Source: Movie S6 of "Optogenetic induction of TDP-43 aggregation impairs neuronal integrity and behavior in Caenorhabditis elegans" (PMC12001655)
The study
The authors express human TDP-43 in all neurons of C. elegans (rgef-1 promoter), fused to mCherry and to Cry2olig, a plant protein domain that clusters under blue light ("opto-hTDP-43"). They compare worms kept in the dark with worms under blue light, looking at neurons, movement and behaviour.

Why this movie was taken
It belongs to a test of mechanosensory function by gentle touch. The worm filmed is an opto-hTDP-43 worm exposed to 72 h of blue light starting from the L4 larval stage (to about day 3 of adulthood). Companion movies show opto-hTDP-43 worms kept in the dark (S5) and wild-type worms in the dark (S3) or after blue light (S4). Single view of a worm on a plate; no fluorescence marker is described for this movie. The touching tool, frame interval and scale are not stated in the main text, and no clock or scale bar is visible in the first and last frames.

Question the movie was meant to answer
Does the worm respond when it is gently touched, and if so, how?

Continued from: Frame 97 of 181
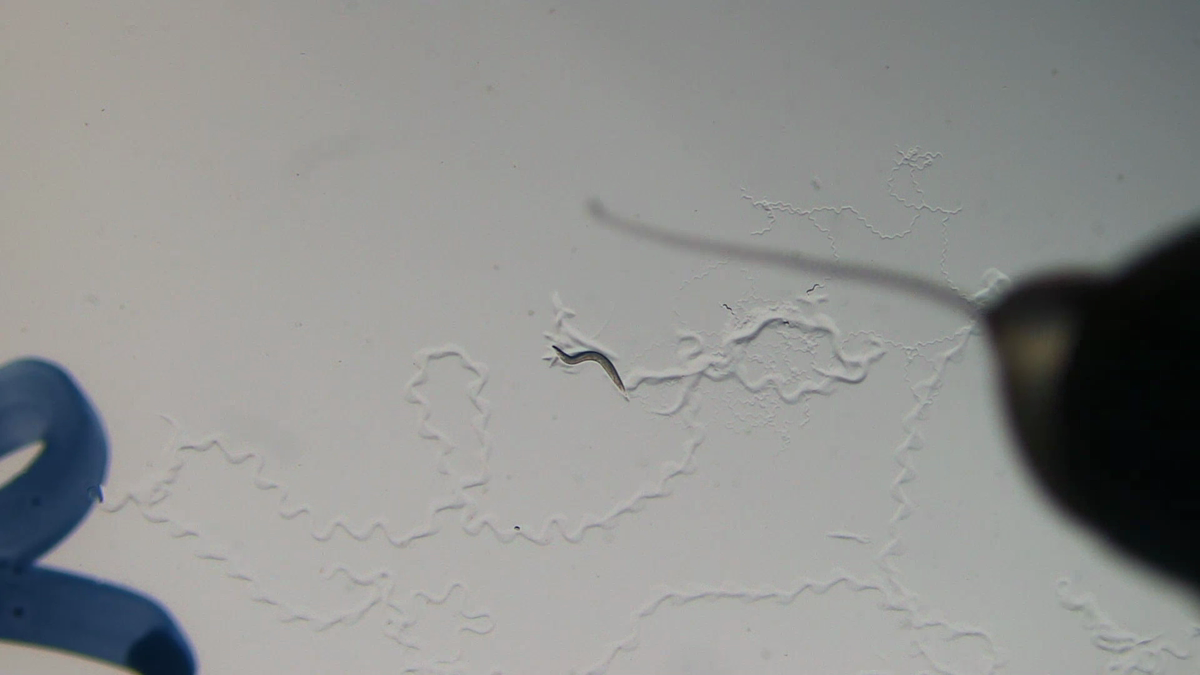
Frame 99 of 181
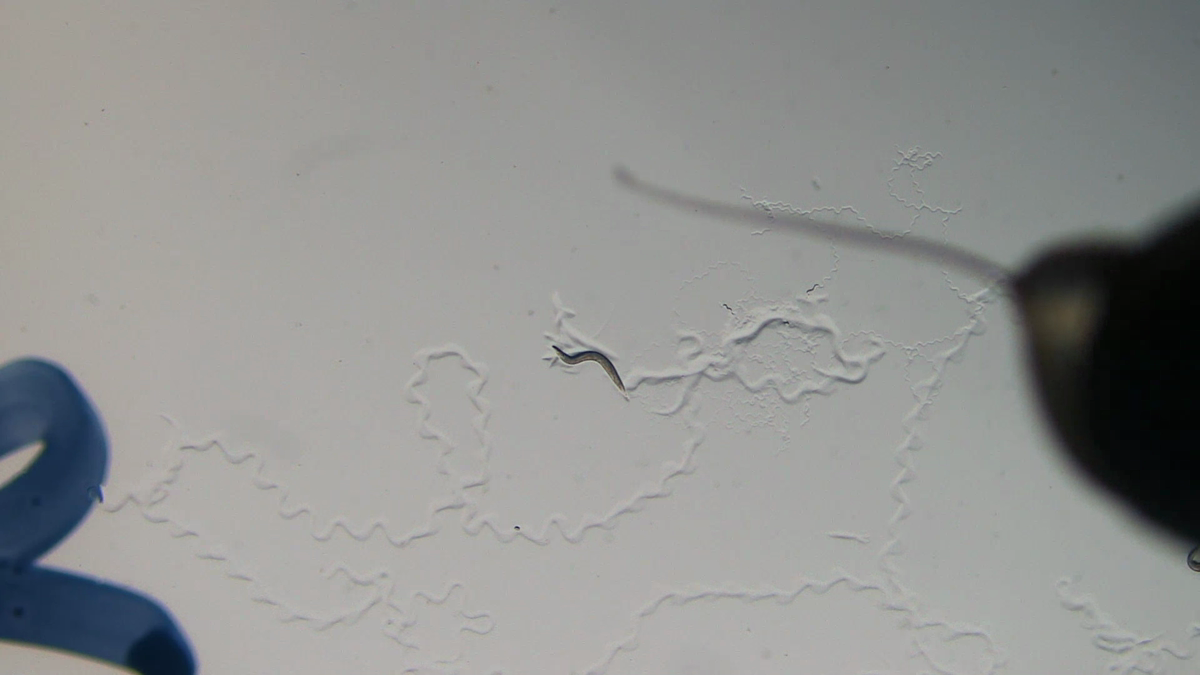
The worm's escape circuit still shows no output: over these two frames both body ends and the shallow S-shaped bend hold their places, with no head sweep or bending wave. The hair only withdraws farther, so the touch neurons receive no new stimulus. With the frame interval unknown, this adds little to the case for a failed response.

The plate does hint at how long the adult has been nearby. Small larvae and a dense patch of fine tracks lie in and around the broad loop of grooves beside it. If these are its progeny, it probably laid eggs there many hours ago, since wild-type embryos need roughly half a day to hatch. Its egg-laying muscles would then have worked at some point, and it has moved only a few body lengths since. That would fit a gradual loss of locomotion, but the larvae's parentage is unproven, and they could have wandered in.

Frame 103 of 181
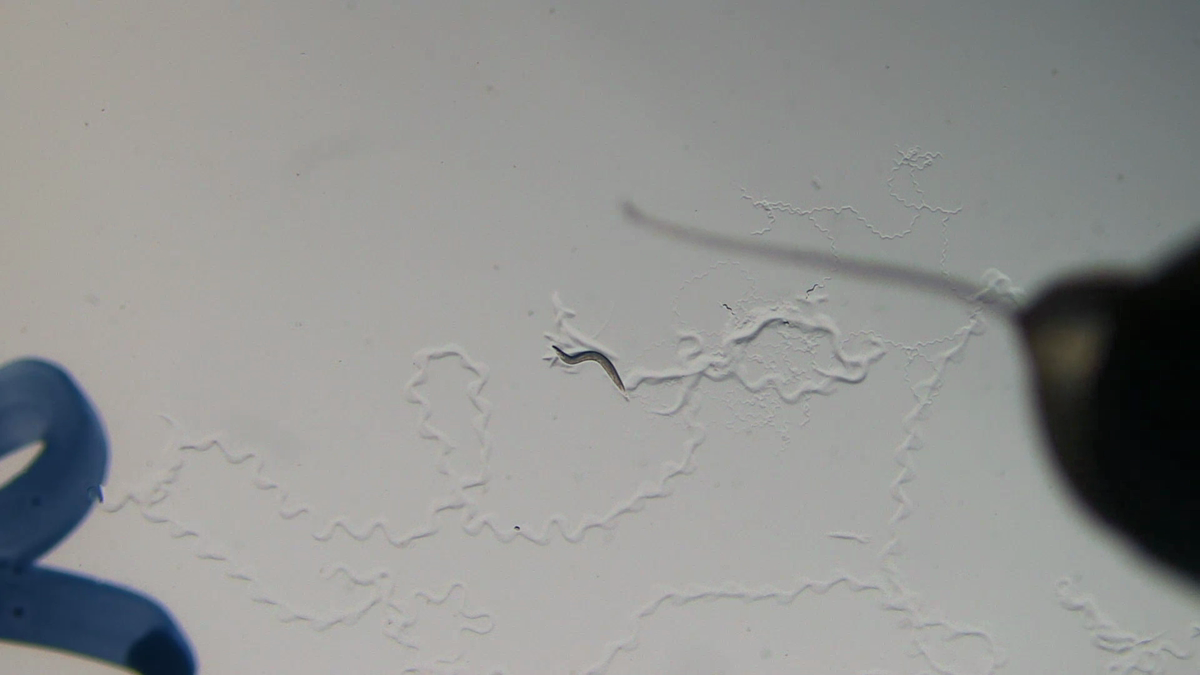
The worm's escape circuit stays without visible output: both body ends keep their places, and no head sweep or bending wave begins during these four frames. The bend the hair left near the scuffed end eases back by only about 0.3% of a body length, a smooth settling that looks passive. The hair has stopped withdrawing and now swings back toward the worm. It is still out of focus and clear of the body, so it is not yet loading the cuticle.

A second touch is probably coming, and the unloaded gap matters for reading it. In wild-type touch neurons, MEC-4 channels adapt to a held load but can respond again to a new indentation once released. Behavioural habituation usually takes repeated taps or touches, so the single earlier stroke seen here would be a weak explanation for another failure. A touch confined to one end would be easier to interpret than that stroke, which crossed both halves in turn, because it would favour one escape direction. Even then, stillness would not separate failed sensing from failed motor output.

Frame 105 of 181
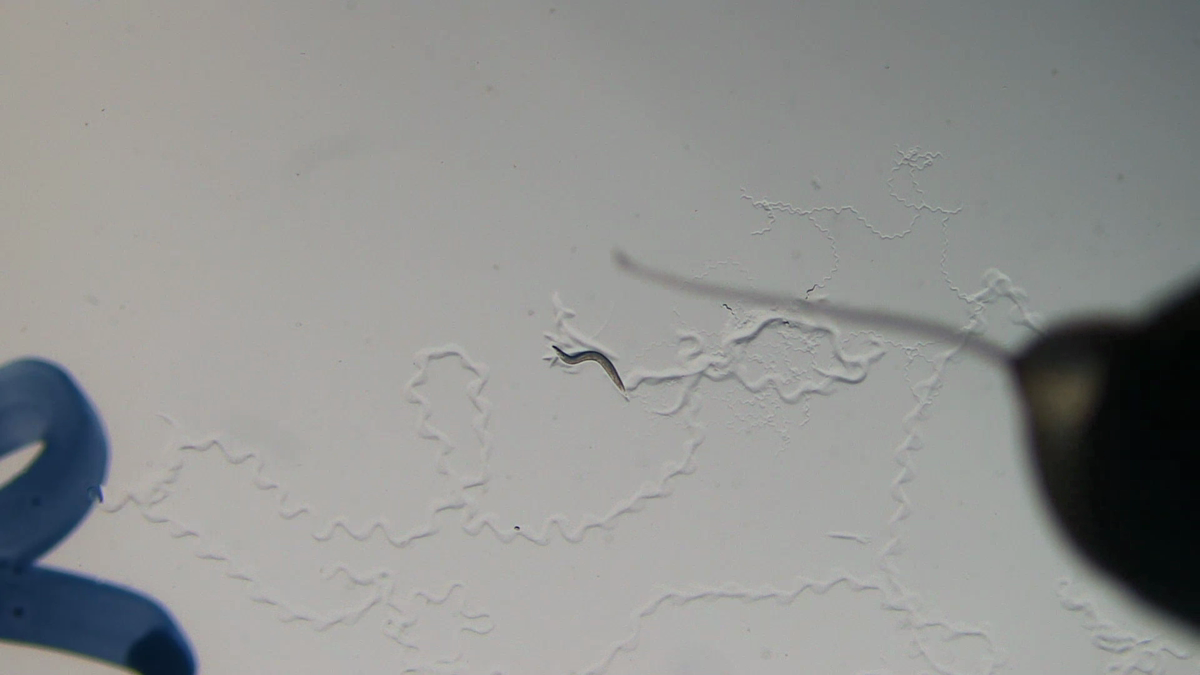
The worm's motor circuit remains without visible output as a second touch approaches. Both body ends and the shallow S-shaped bend stay in place, with no head sweep or bending wave. The hair moves steadily closer over these two frames, but it is still out of focus above the agar and roughly a body length away, so the touch receptor neurons are not being loaded and this stillness is not another failed response.

It does extend the untouched baseline between stimuli. Wild-type adults taken off food usually crawl almost continuously, whereas on bacteria they often dwell. No clear lawn edge is visible around this worm, though a thin lawn could be missed. If food is absent, such a quiet baseline would point toward weak locomotor drive or motor output, and a purely sensory defect would explain it poorly. A short frame interval would weaken that inference.

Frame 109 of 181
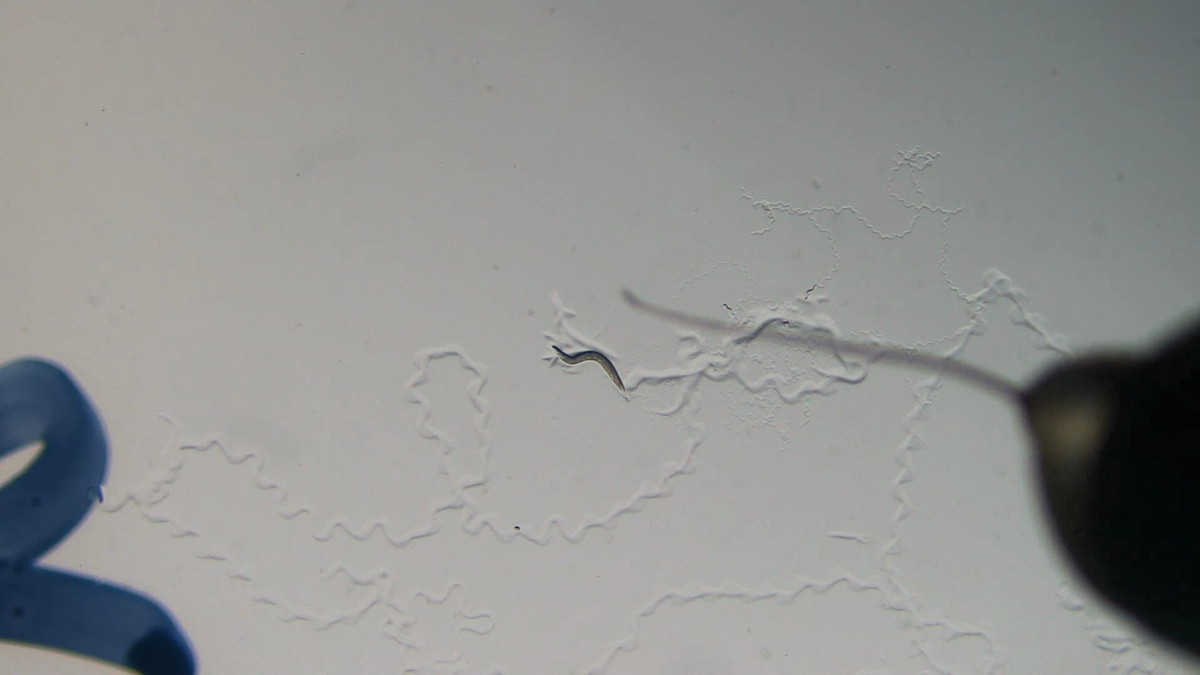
The worm's motor circuit remains without visible output: over these four frames both body ends and the shallow S-shaped bend keep their places, with no head sweep or bending wave. The touch receptor neurons are still unloaded, because the approaching hair remains out of focus above the agar, although its tip is now less than a body length to the side of the trunk. This is more untouched baseline, not a second failed response.

If the hair keeps its present course, it will come down near the end that meets the broad groove, which I have tentatively read as the tail. In wild-type worms, touch there would mainly excite PLM and drive forward escape, making this a cleaner test than the earlier stroke, which passed over that end but loaded the middle and the opposite half as well. Another failure would confirm that the posterior side is silent too, but a shared sensory, interneuron or motor fault would still fit.

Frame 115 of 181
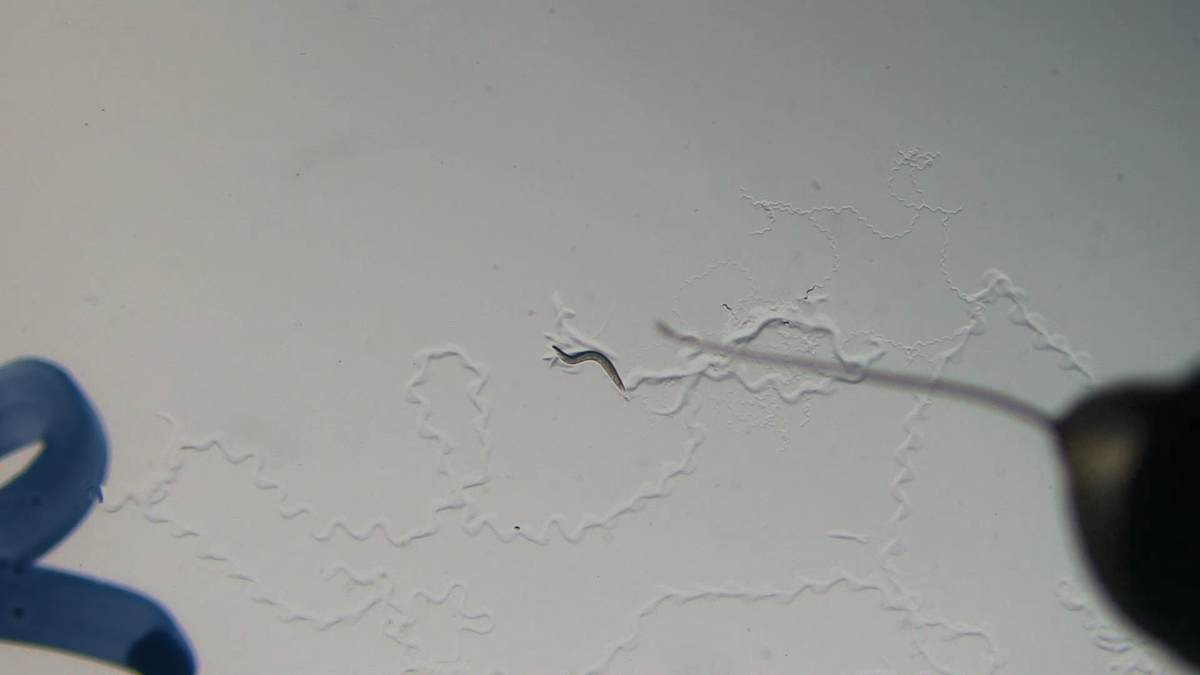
The worm's motor circuit remains without visible output: over these six frames both body ends and the shallow S-shaped bend hold their places, with no head sweep or bending wave. The touch receptor neurons are still unloaded. The hair shifts sideways and draws back a little, so its blurred tip now hangs above the agar beyond the groove end, the tentative tail. The predicted touch there has not happened, and the tip would have to advance and drop to deliver it.

Such prolonged stillness raises an alternative I have not stated: the worm could be moribund or dead rather than touch-insensitive. Its body has not visibly collapsed, but pharyngeal pumping, a useful sign of life, cannot be resolved at this magnification. In other work, a harsh prod, sensed partly by neurons such as PVD, can move worms that lack gentle-touch function. A response to one here would point toward a gentle-touch defect, whereas failure would favour a broader motor or viability problem.

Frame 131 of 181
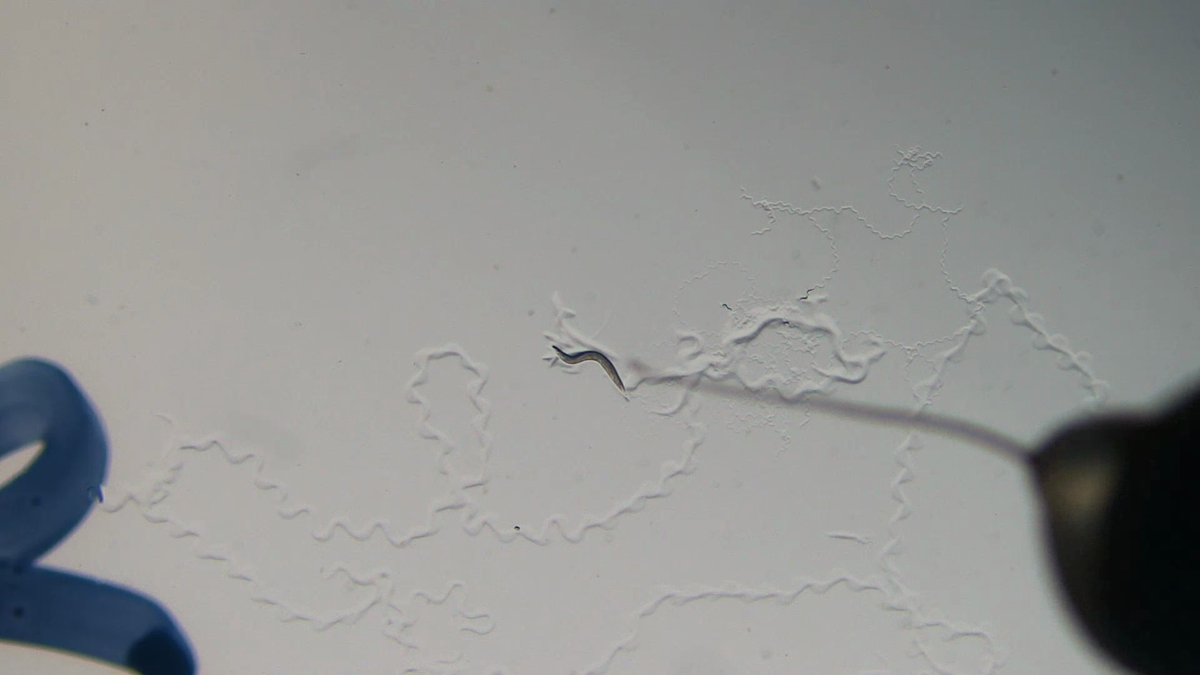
The worm's motor circuit again shows no visible output: both body ends and the shallow S-shaped bend stay in place while the hair hovers, then comes in beside the groove end, the tentative tail. The tip is still out of focus and does not visibly push the body, so contact is unproven and the touch neurons have probably not been loaded again.

The first touch can now be read more firmly. Since lift-off the hair has been withdrawn, brought back and repositioned, presumably by hand, which probably takes longer than the roughly one-second wild-type response. A merely delayed escape is therefore less likely.

Where the hair lands will decide which cells are tested. In wild-type worms, the rear flank is covered by PLM. If this end is actually the head, contact on its very tip would instead engage nose-touch neurons such as ASH and FLP, and would no longer be a clean gentle-touch test.

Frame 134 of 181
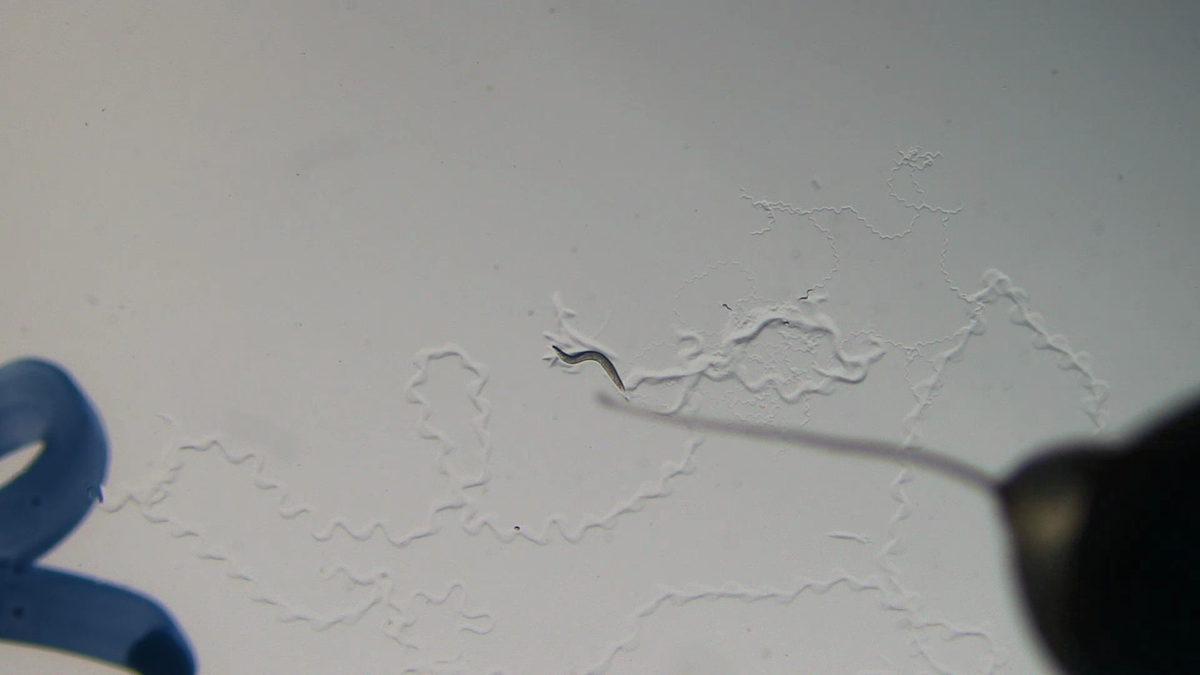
The worm's motor circuit still produces no visible output as the hair sweeps across the groove end, the tentative tail, from one side of the body to the other within three frames. The shallow S-shaped bend and both body ends hold their places, with no forward run, backing or local twitch.

Whether this sweep stimulated the touch neurons is doubtful. The hair stays out of focus as it crosses, and the body end beneath it is neither dragged nor bent, so it probably passed above the cuticle; a very light brush cannot be excluded. In wild-type worms, PLM cell bodies lie in the tail and send processes forward along the flanks, so a real stroke here would normally favour forward escape. This is therefore best read as repositioning, not a second failed touch. The tip now hovers beside the opposite flank near that end, where lowering it could still test PLM if this is the tail.

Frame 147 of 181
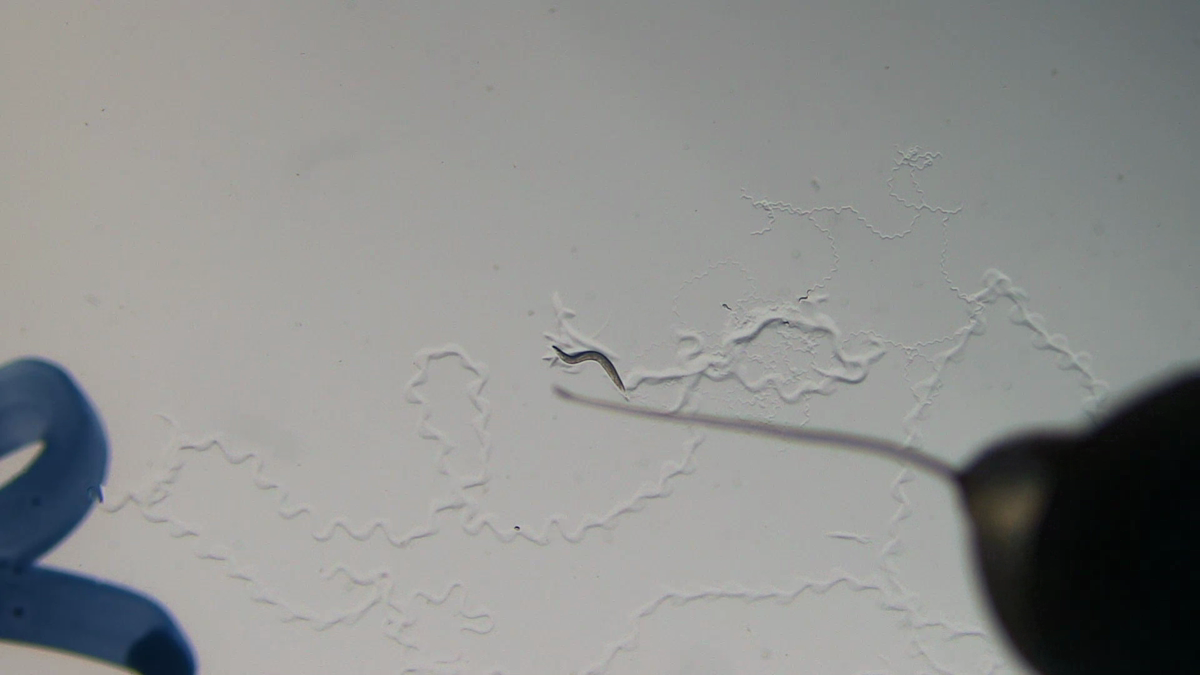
The worm's motor circuit still produces no visible output: both body ends and the shallow S-shaped bend stay in place, with no head sweep or bending wave. The touch neurons are probably still unloaded. The hair first hovers, then slides forward beside the trunk and sharpens as it nears the agar plane, but a gap remains between shaft and cuticle.

The tip has now passed the groove end and lies beside the scuffed end, so my expectation of a touch confined to the tentative tail looks less likely. A sideways stroke from here would cross much of the trunk and could again recruit both ALM/AVM and PLM, whose escape circuits compete in wild-type worms.

The resting posture offers a weak clue about the motor side. The body is neither coiled nor obviously shortened, as strong muscle hypercontraction would tend to make it, so if output has failed, too little excitatory drive to muscle is the likelier form. Death or deep quiescence would look similar.

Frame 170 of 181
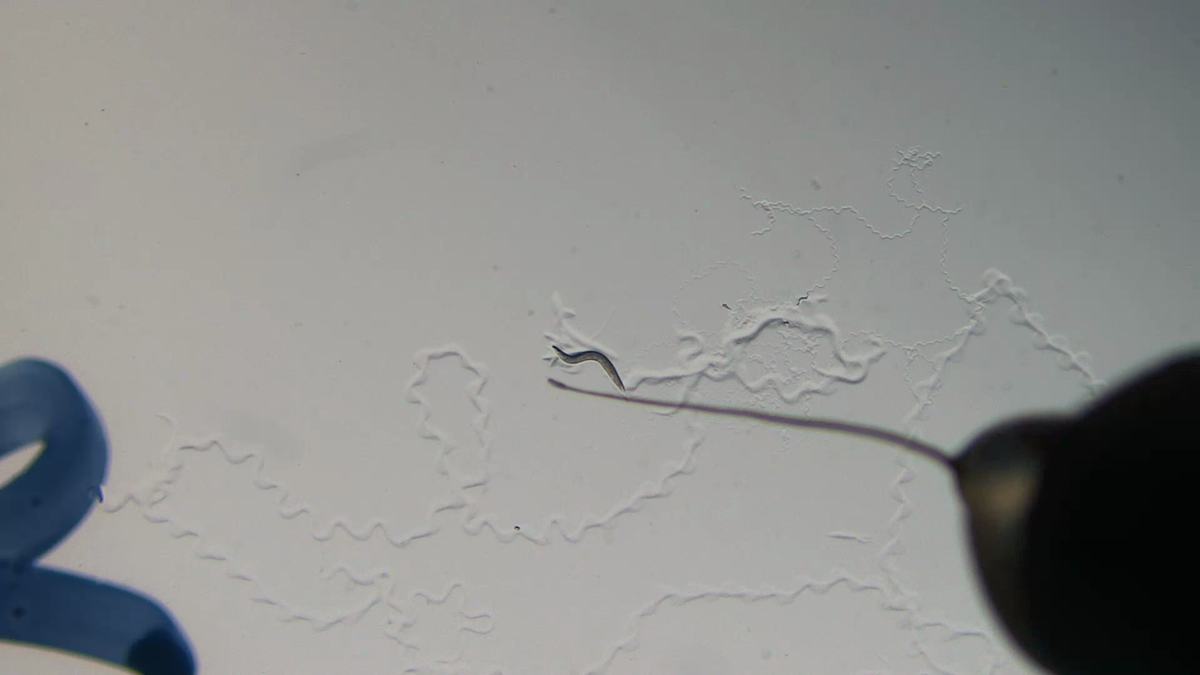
The worm's motor circuit stays without visible output as the second stimulus comes within reach. Over these 23 frames both body ends and the shallow S-shaped bend keep their places, with no withdrawal, head sweep or bending wave. The hair makes two approaches to the groove end, the tentative tail: it comes up to its tip while still slightly blurred, draws back, then returns in sharper focus near the agar plane until the two nearly or just touch. The scuffed end is still clear, so any contact so far is at one end, not across the trunk as I expected.

If this end is the tail, PLM would be the main gentle-touch neuron loaded here, and in wild-type worms its drive through PVC and AVB favours a forward run. The body end is not pushed or dented, however, whereas the first stroke visibly shifted the body, so I would not yet score a second failure. What has lengthened is the quiet period since lift-off, which fits weak locomotor drive, deep quiescence or death better than a purely sensory loss.

